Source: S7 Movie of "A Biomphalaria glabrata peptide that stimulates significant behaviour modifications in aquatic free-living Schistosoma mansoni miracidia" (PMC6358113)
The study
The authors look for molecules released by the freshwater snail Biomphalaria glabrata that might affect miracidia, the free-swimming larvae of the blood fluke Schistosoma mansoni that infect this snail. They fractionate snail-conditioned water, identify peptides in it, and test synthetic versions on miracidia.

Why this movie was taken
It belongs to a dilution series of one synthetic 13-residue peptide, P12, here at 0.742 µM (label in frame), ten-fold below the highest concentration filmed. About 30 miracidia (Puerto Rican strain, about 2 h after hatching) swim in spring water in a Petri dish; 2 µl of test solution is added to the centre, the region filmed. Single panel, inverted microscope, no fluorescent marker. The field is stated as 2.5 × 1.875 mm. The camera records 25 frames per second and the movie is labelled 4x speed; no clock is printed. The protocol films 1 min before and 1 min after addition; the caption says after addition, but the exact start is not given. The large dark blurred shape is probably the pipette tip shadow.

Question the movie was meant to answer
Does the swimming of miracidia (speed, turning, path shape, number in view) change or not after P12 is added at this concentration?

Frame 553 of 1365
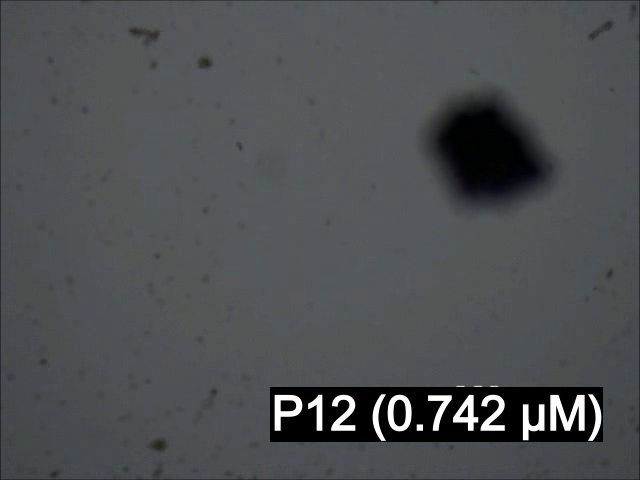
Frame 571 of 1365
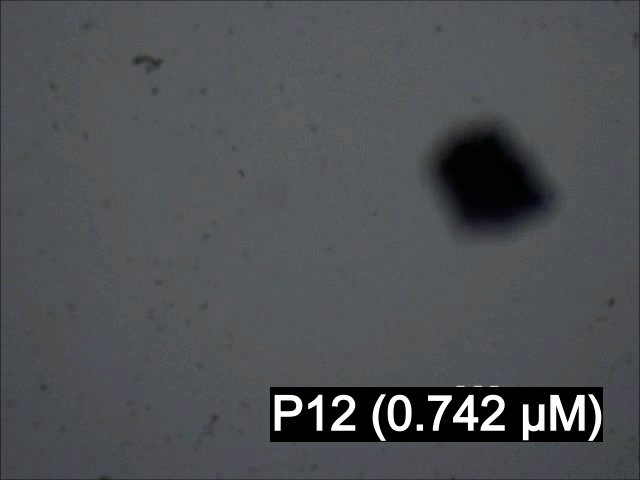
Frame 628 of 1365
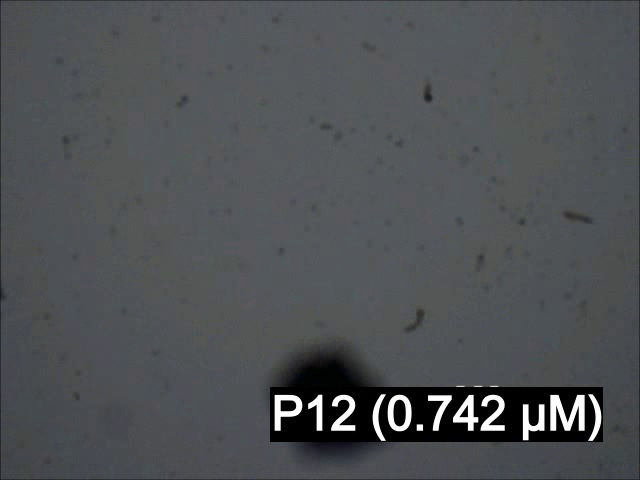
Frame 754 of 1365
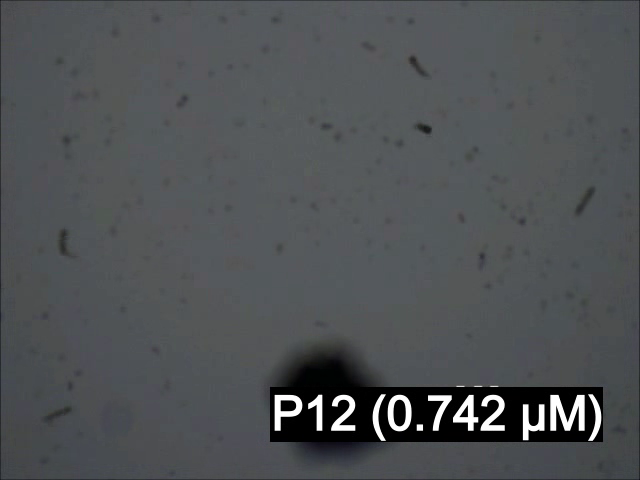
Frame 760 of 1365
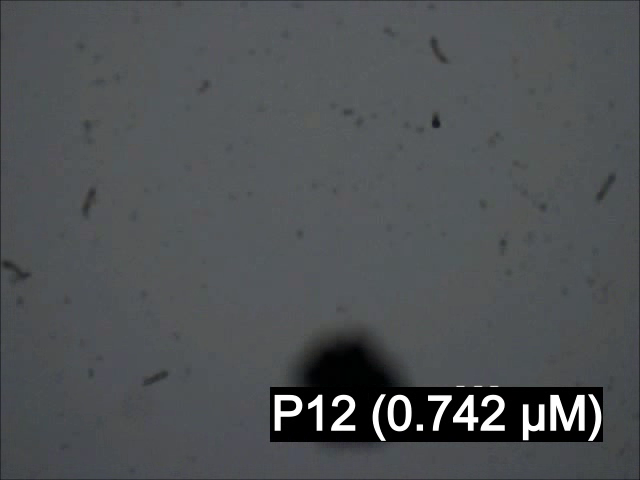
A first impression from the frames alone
Old holding sites gain a second occupant, giving stable V-shaped pairs. One bent larva settles with an end at a speck and is found there at every later view. By 1129 a second body shares that point, and another V forms where a single larva was held earlier. The limbs of one V total about 0.27 mm, and each shortens and lengthens on its own, so two animals are involved. Two recruitments to used sites in a mostly open dish suggest local stickiness, a debris trap, retained peptide, or a mark left by the first larva. A larval secretion that retains others would be novel, but it is inference.

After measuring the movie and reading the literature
Stuck larvae get a second larva beside them
In one dish of blood-fluke larvae, individuals became held by one end at seven small fixed points, and at two of these a second larva came to share the point with the first, forming a V; why they are held was not tested.

What could not be tested comes first: no movie opened shows plain water or a particle-free version of this dish, and no held larva was removed. The cause of holding, and any part played by the peptide, is open.

Miracidia normally keep swimming. Here some are held by one end, bending and contracting about a fixed point. I placed most frames from 163 on in one dish map; specks and the dark mark shift together, so both belong to the dish.

What is seen: 7 holding points in one dish, of which 2 gained a lasting second larva. At A a larva is held from 553 and a second limb is present from 1129 to the end; the join is off camera. At B a larva is pinned from about 640, another approaches at 1105-1117, and a V is seen from 1159 to 1276. The limbs sum to 270-290 um at A and 200 um at B. Their length correlations are 0.44, 0.11 and 0.07; the first speaks against full independence, but at B the newcomer is seen arriving. Both first larvae were still present, so these are joinings to a held larva, not re-use of an empty point.

What speaks against recruitment: an earlier visitor lay over the larva at B and left at 898, so 1 of 2 observed contacts there was retained. D emptied at 1345 and was not refilled in the 18 frames left.

What speaks for and against debris: a speck lay about 4-8 px from the later hinge at A, and the larva at C overlies an earlier speck by eye. I withdraw the 0.8 and 2.2 px distances from a check, which were circular. B and E show no dark object beforehand, and S8, rich in specks, showed no pinned larva in the windows screened.

Two pairs among nine arrests are unlikely under uniform placement (p = 0.0004) but not under equally sticky specks (0.087) or a body-length catch radius (0.05-0.31); the test is post hoc.

The V-pair was recognised in 0 of 5 other movies, weakly screened. S9 shows one larva against a debris clump.

The source paper describes larvae that stop and extend, contract and rotate; no passage on points or pairs was found, and Fig 5 and S3 Table do not show them. I favour ordinary trapping, perhaps helped by contact with the held larva. A larval secretion is not excluded but has no direct support.

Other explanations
1. Larva-to-larva contact or adhesion (about 22%; compatible with trapping). For: at B the newcomer meets the held larva before sharing the hinge (1114-1159). Against: the visitor at 877-895 left.
2. Secretion or mark left by the first larva (about 4%). For: 2 joins. Against: 1 of 2 contacts at B was not retained; no vacated point was seen refilled (D empty 1345-1363, only 18 frames). First larva and point were never separated.
3. Retained peptide at the points (about 4%). Untestable: no marker of the peptide and no vehicle movie.
4. Chance coincidence (about 5%). 9 arrests, 2 pairs within 10 px: p = 0.0004 for uniform placement, 0.087 for equally sticky detected specks; for 35 px, 0.05 and 0.31. Post hoc; the speck null uses only 68 detected specks, and more specks would lower its p.
5. One folded or dividing animal: rejected at B, where the newcomer is seen arriving; at A the join is unseen, but the limb sum of 270-290 um and the growth from one limb to two favour two animals.

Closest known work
Nearest opened: PMC6358113, the source paper. Same: larvae that stop, extend, contract and rotate in place. New here: the same dish points followed through time, and 2 of 7 points taken by a lasting second larva. PMC12704881 was opened by term search only: tracking of miracidia with a snail peptide; one unrelated passage returned. PMC9589101, PMC6744689, PMC13026224, PMC4723143: not opened, openings only. Three searches do not establish absence from print.

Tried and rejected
Plain phase correlation locked to zero shift from a fixed image pattern; median subtraction fixed it. Mark centroid fails when cut by frame edge or label. 'Moving pipette shadow' rejected. A drifting anchor at A was suspected by eye; occupancy peaks spread over about 10 px, near registration error, so small drift is neither shown nor excluded. The 0.8 and 2.2 px speck distances of a check are withdrawn as circular. A strict 'visible debris only' rule is not supported at B and E.

